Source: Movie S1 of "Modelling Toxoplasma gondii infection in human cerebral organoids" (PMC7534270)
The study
The authors grow cerebral organoids from H9 human embryonic stem cells, incubate them with tachyzoites of the parasite Toxoplasma gondii, and test whether the organoids can serve as an in vitro model of brain infection.

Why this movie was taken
To follow the parasites live with one organoid. After removal of the Matrigel, organoids were incubated with 1,000 tachyzoites for 4 h and washed; filming is described as starting 1 d after infection with the type II strain ME49 expressing GFP. Green is GFP carried by the parasites; the grey transmitted-light image shows the organoid, which is not fluorescently labelled. Single panel from an automated microscope at 37°C; the methods state nine imaged positions and z-stacking. Images were taken every 30 min for up to 50 h; the printed clock, apparently hours:minutes:seconds, runs from 2:00:01 to 30:00:01 here. What its zero corresponds to is not stated. The scale bar label is hard to read, probably 2000 µm.

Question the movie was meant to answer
Where is the parasite GFP signal in relation to the organoid, and how do its position, extent and brightness behave over time?

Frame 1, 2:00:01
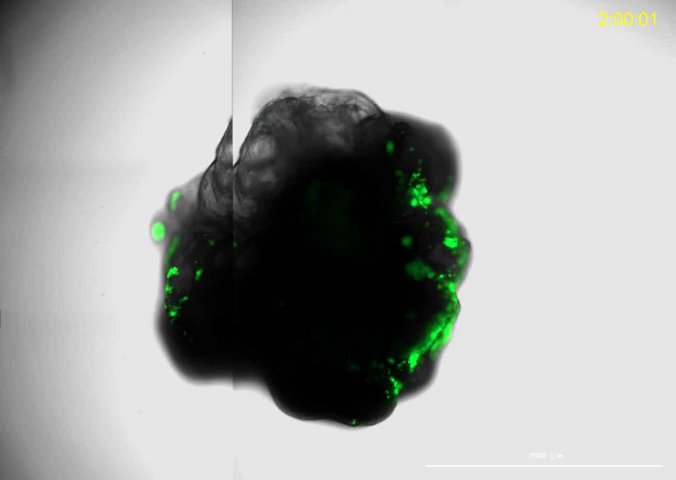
Toxoplasma tachyzoites are already established along the margin of this cerebral organoid, a lobed ball of human neural tissue that typically contains progenitors around ventricle-like cavities, neurons and some glia, but no blood supply and normally few or no immune cells. From other work, a tachyzoite about 6 µm long glides to a host cell, invades actively and divides inside a parasitophorous vacuole. The daughters eventually lyse the cell and invade neighbours; type II strains such as ME49 can instead convert to slow-growing bradyzoites in cysts. The movie tests how these parasites persist, multiply or spread when the host is brain-like tissue.

Parasite GFP is patchy: it lines much of one lobed flank, with a smaller group on the opposite flank beside a bright oval body at the edge. By the 2000 µm bar the organoid spans about 2.5 by 2.8 mm and the larger patches 100 µm or more, so each probably holds many parasites in neighbouring cells, though single vacuoles cannot be resolved. The oval, about 140 by 100 µm, could be a parasite-filled bud or cavity, or trapped debris. The translucent, vesicle-like lobes have little signal. The dark core is not wholly blank: a very faint, diffuse glow about half a millimetre across shows through its upper part. It could be parasites deep inside or on the far side, or tissue autofluorescence, so a rim-restricted infection is not proven.

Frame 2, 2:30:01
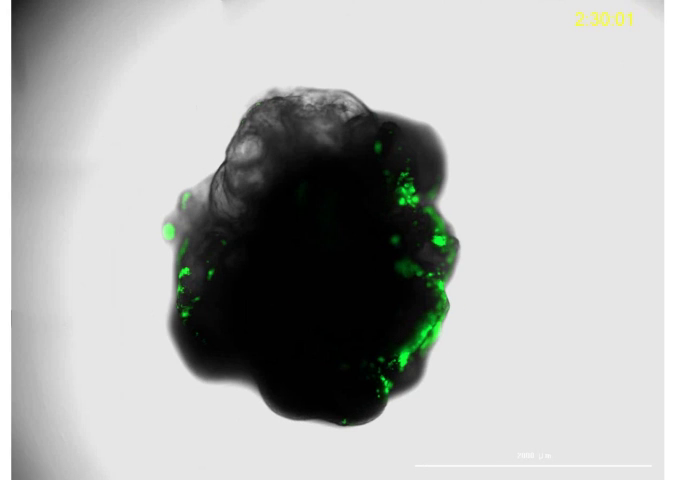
The parasites hold their positions over this half hour, as expected if most are inside host cells. The GFP patches on both flanks keep the same arrangement, with no new focus or dispersing burst that would suggest a large egress. From other work, a gliding tachyzoite covers about a micrometre or more per second, whereas one division cycle takes roughly 6 to 12 h. Free parasites could therefore have scattered by now, but growth inside vacuoles would barely show. Single parasites are near the resolution limit here, so a few could move or invade unnoticed.

The parasites' displayed signal is already lower: the heavily infected flank loses about 16% and the faint glow in the upper core fades markedly. So fast a drop without any change of pattern is probably early bleaching or settling focus rather than parasite death.

The bright oval keeps its place beside the neighbouring focus, so it is probably attached to the tissue rather than drifting, although its contents remain unknown.

The organoid has not contracted: its apparent narrowing comes from better alignment of the image tiles, which previously duplicated a strip of tissue, including one small GFP focus.

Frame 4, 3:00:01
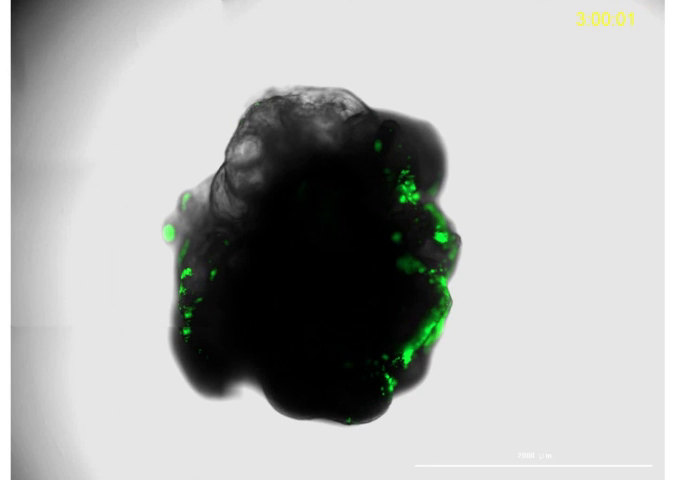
The infection is still in a quiet phase. Across the organoid the parasite GFP foci keep their arrangement and roughly their brightness, so an hour has now passed without visible large-scale egress or spread. That is only a fraction of a typical tachyzoite division cycle, so this stillness fits slow growth inside host cells but cannot distinguish dividing tachyzoites from parasites turning into bradyzoites, or from non-growing ones.

The apparent extra focus on the flank below the bright oval is probably not a new infection, nor has the lobe beneath it bulged. The focus, the faint specks below it and the lobe's edge are all displaced by the same distance, which points to image tiles misaligned at a seam and repeating a strip of tissue.

On the heavily infected flank, some foci stay dim and blurred beside crisp ones. These probably lie at other depths, so parasites may not all sit at the surface.

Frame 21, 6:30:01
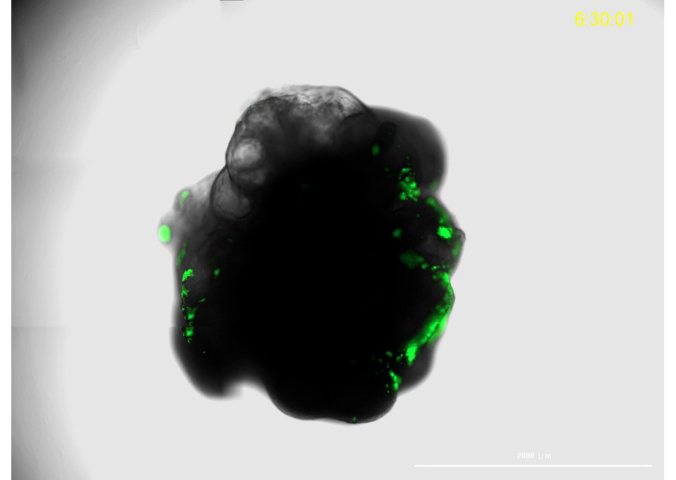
The organoid is slowly changing shape and appears to carry its parasites with it, while their signal falls. Over three and a half hours the translucent vesicle-like lobe above the oval body becomes rounder, and both flanks push outward, widening the organoid by about 3% while its height barely changes. The vesicle probably swells as its epithelium moves fluid into the lumen, though settling, slight rotation or a focus change could contribute.

The GFP foci on the heavily infected flank shift with the neighbouring tissue edge, by tens of micrometres. This gradual, shared drift fits parasites held in or on tissue rather than gliding independently. The oval also moves outward with its lobe, supporting attachment.

The parasites show no clear new focus or burst. GFP on the heavily infected flank drops by about a fifth, and the cluster at its upper end loses about a third, while the saturated focus beside the knob cannot show such a change. The faint glow in the core disappears altogether. Bleaching, focus, lower GFP expression or parasite loss could each contribute, and the decline is too smooth to choose between them. Growth remains unresolved, since this interval is still shorter than a typical division cycle.

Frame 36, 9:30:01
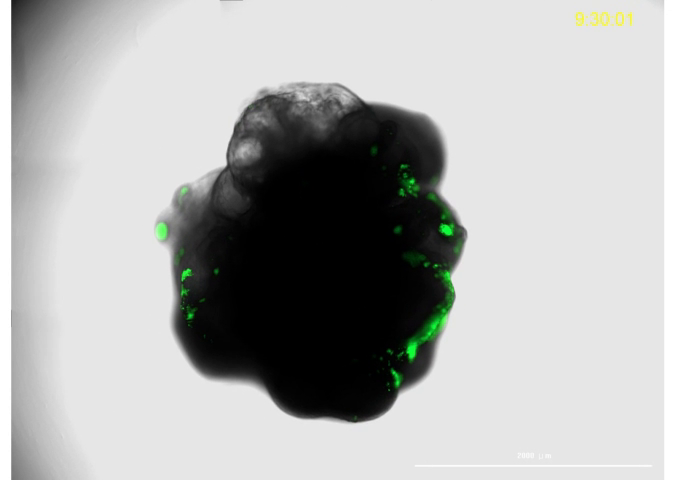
The parasites remain anchored in a slowly deforming organoid, and their GFP signal shrinks rather than expands. Foci on both flanks keep their arrangement, with no clear new focus or scattering burst, but signal on the heavily infected flank falls by about 15% and the dim patches inside it lose the most. About 7.5 hours of filming now approaches or passes one tachyzoite cycle, since ME49 is reported to replicate about every 6 to 8 h in vitro (PMC12860780), so a synchronous doubling might have begun to show. Its absence fits slow or asynchronous growth, growth offset by parasite loss, or partial conversion to bradyzoites, which in cultured human neurons can begin within 12 h of infection (PMC10031036). Saturated foci and tissue depth could hide modest gains, and bleaching would lower the signal without any change in parasite number.

The oval body continues outward gradually, by roughly 25 µm, as the translucent vesicles rise slightly. This supports attachment to moving tissue, perhaps through continued fluid swelling, although settling or rotation remains possible.

The lowest focus on the oval's flank has not been cleared, nor has its lobe retracted: better-aligned tiles removed a repeated strip of tissue.

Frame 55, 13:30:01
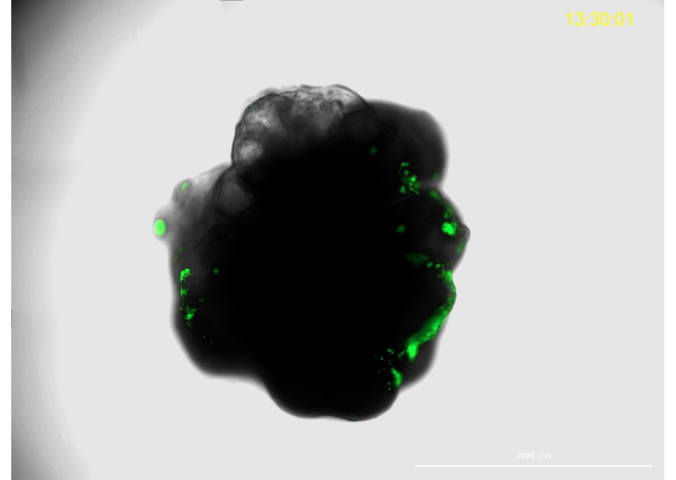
The parasite population is still not visibly expanding, and its signal keeps declining, by about 16% on the heavily infected flank over these four hours. The bright foci stay in place relative to nearby tissue, while the marginal band looks thinner and many weaker foci fade, including those near the oval and the cluster at the band's upper end. Parasite loss or lower GFP expression could explain this, but so could bleaching or tissue leaving focus. Filming now spans 11.5 hours, near the upper end of a typical tachyzoite cycle, so widespread productive growth looks less likely; bradyzoite conversion remains a guess without a stage marker.

The organoid deforms unevenly. The translucent vesicle lobe draws in on its outer side and part of its crown sinks slightly, while the oval and the knob on the opposite flank move outward by roughly 15 to 35 µm. Continued vesicle swelling, suggested earlier, no longer fits; fluid loss, tissue tension or slight tilting are possible. The foci beside the knob move with it, again supporting tissue-held parasites.

The host tissue is also becoming more opaque: the dark core has spread into the base of the translucent lobes, and its area is about 5% larger than four hours ago. The tissue is probably thickening or overlapping along the light path, which could also dim parasites lying behind it.

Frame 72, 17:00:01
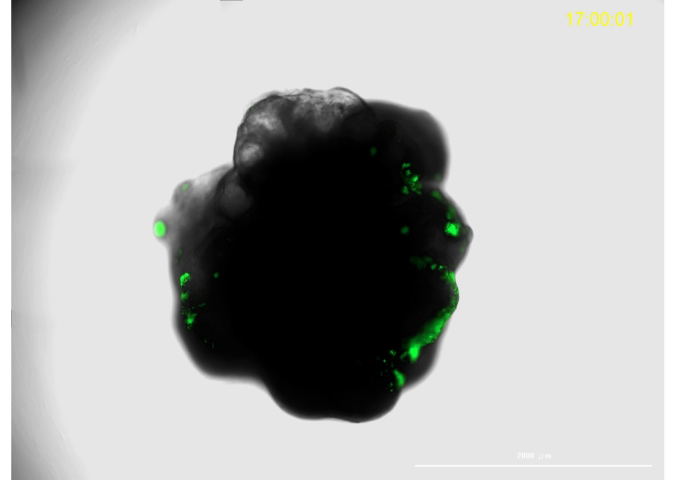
Even after 15 hours of filming, longer than the upper end of a typical tachyzoite cycle, the parasite population shows no net expansion. The bright GFP foci persist, with no scattering burst or clear new colony, but signal on the heavily infected flank falls by a further 16% or so, and weak foci near the oval and beside the opposite knob approach the detection limit. If most parasites were dividing and surviving, total signal should by now have risen unless bleaching masked it. Slow growth, growth balanced or outweighed by loss, or bradyzoite conversion all remain possible, and saturation or tissue depth could hide modest gains.

The heavily infected flank drifts outward by about 25 to 35 µm. Its marginal band and an isolated focus farther inside move together, so that inner focus also appears tissue-held. On the opposite flank, the foci below the oval slide downward together by about 40 µm and a branched focus among them loses its projections, perhaps as parasite-laden cell processes retract or leave focus. Meanwhile the oval stops moving outward, and the vesicle lobe's outer wall and crown keep shifting inward and down while the dark core continues to spread. This lopsided pattern probably reflects slight rolling or settling together with local tissue deformation, rather than uniform organoid growth.

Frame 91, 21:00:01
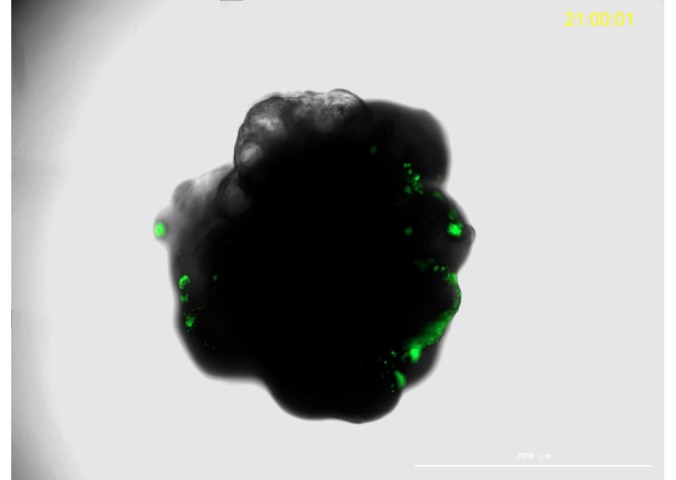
The infection persists without visible expansion after 19 hours of filming, and parasite signal still declines, by about 9% on the heavily infected flank and slightly less on the other. Bright GFP foci remain, with no scattering burst or clear new colony, but a dim focus in the lobe above the oval nearly disappears and the upper part of the band looks fainter and more granular. The lobe holding that lost focus stays as translucent as before, so darker tissue does not explain its loss. Local parasite loss, reduced expression, bleaching or defocus each could. The oval's GFP also begins to shrink and dim while the tissue bud around it remains.

The persistent foci fit slow growth, growth balanced by loss, or bradyzoite conversion, but GFP alone does not report stage.

The organoid keeps deforming gradually. The knob, the upper part of the band and the isolated inner focus move outward by roughly 20 to 30 µm, while the lowest foci barely move and the vesicle crown sinks. Foci below the oval shift downward and slightly outward too, so sagging or local flattening now seems at least as likely as the rolling suggested earlier. Parasites still move with nearby tissue rather than dispersing.

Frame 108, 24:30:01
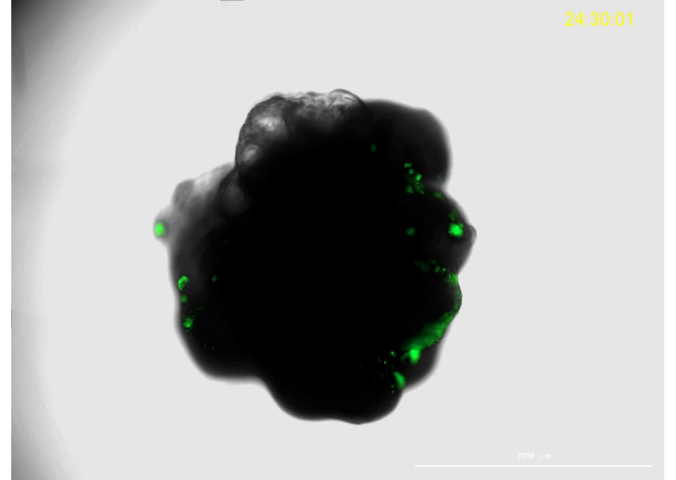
The infection stays in place but not at full strength after 22.5 hours of filming, now roughly two to four typical tachyzoite cycles. Unchecked division should have raised parasite number about fourfold or more, yet the main GFP foci neither enlarge nor seed clear new ones, and signal on each flank falls by a further 12 to 16%. The upper part of the band fades most, and the oval's GFP keeps shrinking inside its bud. The hook-shaped focus below the oval now looks like a loop with a dimmer middle, perhaps because its centre has lost parasites or they lie around a small cavity.

Most parasites are therefore probably growing very slowly, dividing while being lost at a similar or higher rate, or converting to bradyzoites. Persistent GFP makes wholesale parasite death unlikely, but bleaching, saturation and depth still prevent a count.

The organoid's deformation is slight and gradual. The vesicle lobe's outer wall draws inward, while the knob, its neighbouring foci and the isolated inner focus shift outward by about 10 to 20 µm. Foci below the oval edge outward on the opposite flank. This continued two-sided spreading favours sagging or flattening over simple rolling, with parasites carried along by the tissue.

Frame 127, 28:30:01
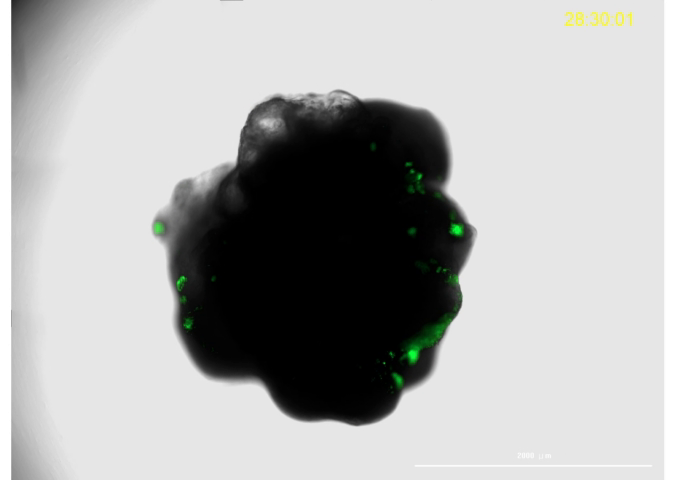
The parasite population stays in place without net expansion through 26.5 hours of filming, and its signal falls by roughly another eighth. The main GFP foci on both flanks persist with no scattering burst or clear new colony, while the upper band thins to a few grains, the oval's GFP no longer saturates and the faintest specks below the oval's neighbouring foci become harder to see. The isolated inner focus is an exception: it has stopped fading and is slightly brighter than at 24:30:01. Uniform bleaching alone cannot produce that mixture, so local differences in parasite survival, GFP expression, focus or overlying tissue must contribute. Continued survival with little growth still fits bradyzoite conversion, or division balanced by loss.

The translucent vesicle lobe changes visibly: its outer wall draws in by roughly 20 µm, and a small clear cavity near its base darkens. It is probably losing luminal fluid or tilting so that denser tissue overlaps it. On the heavily infected flank, the isolated inner focus edges outward while the lowest foci edge inward by about 10 µm. That mixture weakens uniform flattening and points to uneven local tissue movement, perhaps with slight rotation, carrying parasites along.

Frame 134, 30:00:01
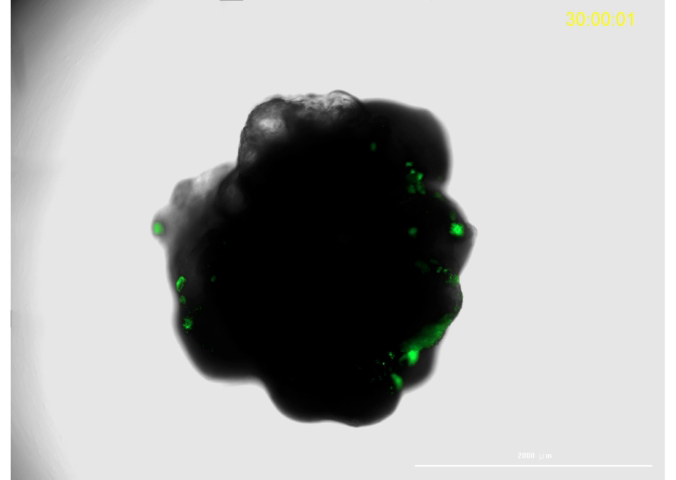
The infection keeps its layout over this last hour and a half, while its signal still falls slowly. Parasite GFP foci on both flanks keep their places, but the total drops by about 8% and the oval body loses more, about a sixth, as its GFP shrinks within the bud. The vesicle lobe's inward drift is small or paused. The focus beside the knob looks slightly more granular, but this could be a small focus shift rather than parasites rearranging. The faint specks below the oval's neighbouring foci are barely detectable, so whether small vacuoles there are being lost remains open.

Across 28 hours of filming, parasites persist mainly at the organoid's visible margin and move with the tissue, without visible net expansion or large-scale egress. The displayed GFP has fallen to about a third of its value at 2:30:01, steadily and without recovery. The remaining GFP suggests that some parasites survive, probably growing slowly, offsetting division with loss, or converting to bradyzoites, while bleaching may account for part of the fall. Distinguishing these would need stage markers, a bleaching control and sections, which would also reveal parasites hidden in the dark core, itself nearly 30% larger in area than at 2:30:01.

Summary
Toxoplasma tachyzoites invade host cells, divide inside vacuoles and lyse out to infect neighbours; type II parasites can instead become slow-growing bradyzoites. At 2:00:01, parasite GFP already lines one lobed flank of the cerebral organoid, with a smaller group on the other and a very faint glow in the dark core that is gone by 6:30:01. Through 30:00:01, the foci keep their arrangement and drift with the nearby tissue, as expected of parasites held inside cells or on tissue. No scattering burst or clear new colony appears.

Parasite signal falls throughout, by about 3 to 5% per hour, and ends at roughly a third of its value at 2:30:01. By 13:30:01 the marginal band is thinner. By 24:30:01 its upper part is fragmented, the group below the oval body is reduced and the focus above the oval is gone. Twenty-eight hours spans about two to five typical tachyzoite cycles, so unchecked growth should have been visible unless bleaching masked it. Growth is probably slow or outweighed by loss, but bleaching or defocus could contribute. The organoid deforms slowly: it widens by nearly 10% after 2:30:01, its vesicle lobe narrows, and its opaque core spreads by nearly 30% in area.

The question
The movie answers partly. Parasite GFP lies mainly along the visible margin (2:00:01), in patches that persist at 30:00:01. Positions change only gradually, by tens of micrometres, with the tissue (6:30:01, 13:30:01, 24:30:01). Visible extent and brightness fall continuously from the start, already measurable by 6:30:01, although a few foci stay bright. There is no net visible spread.

The dark core could hide parasites, and the faint early glow there may be some of them, so depth and true restriction to the rim remain unresolved. Without parasite counts, a stage marker or a bleaching control, falling GFP cannot be equated with parasite death.

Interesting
First, signal loss is uneven. The focus beside the knob and the one at the band's lower end stay near saturation, and an isolated inner focus stops fading after about 17:00:01, while the upper band loses over 80% and the focus above the oval vanishes from tissue that stays translucent. Parasites may survive better in some tissue niches. I am fairly sure of the pattern, which uniform bleaching alone does not explain, but not of the cause. Confocal stacks with a constitutive second reporter, a bradyzoite-specific reporter and a host-death dye would test it.

Second, a hook-shaped focus below the oval looks ring-like at 24:30:01 and 30:00:01. Parasites may line a cavity or surround dead cells; at very roughly 75 µm, it is probably too large for one ordinary vacuole. Confidence is low. Sections stained for parasites, cyst wall and host cell types would show its structure.

Third, the vesicle lobe narrows and the round clear cavity near its base dims while another pocket higher up brightens. The GFP in the oval shrinks and dims from about 21:00:01, though the bud around it remains. The epithelium could be losing luminal fluid or integrity, but rotation or overlapping tissue is plausible, especially with one pocket clearing as another darkens. I am fairly sure of the change and unsure of the cause. Uninfected organoids, luminal tracers and junction staining would test whether infection matters.

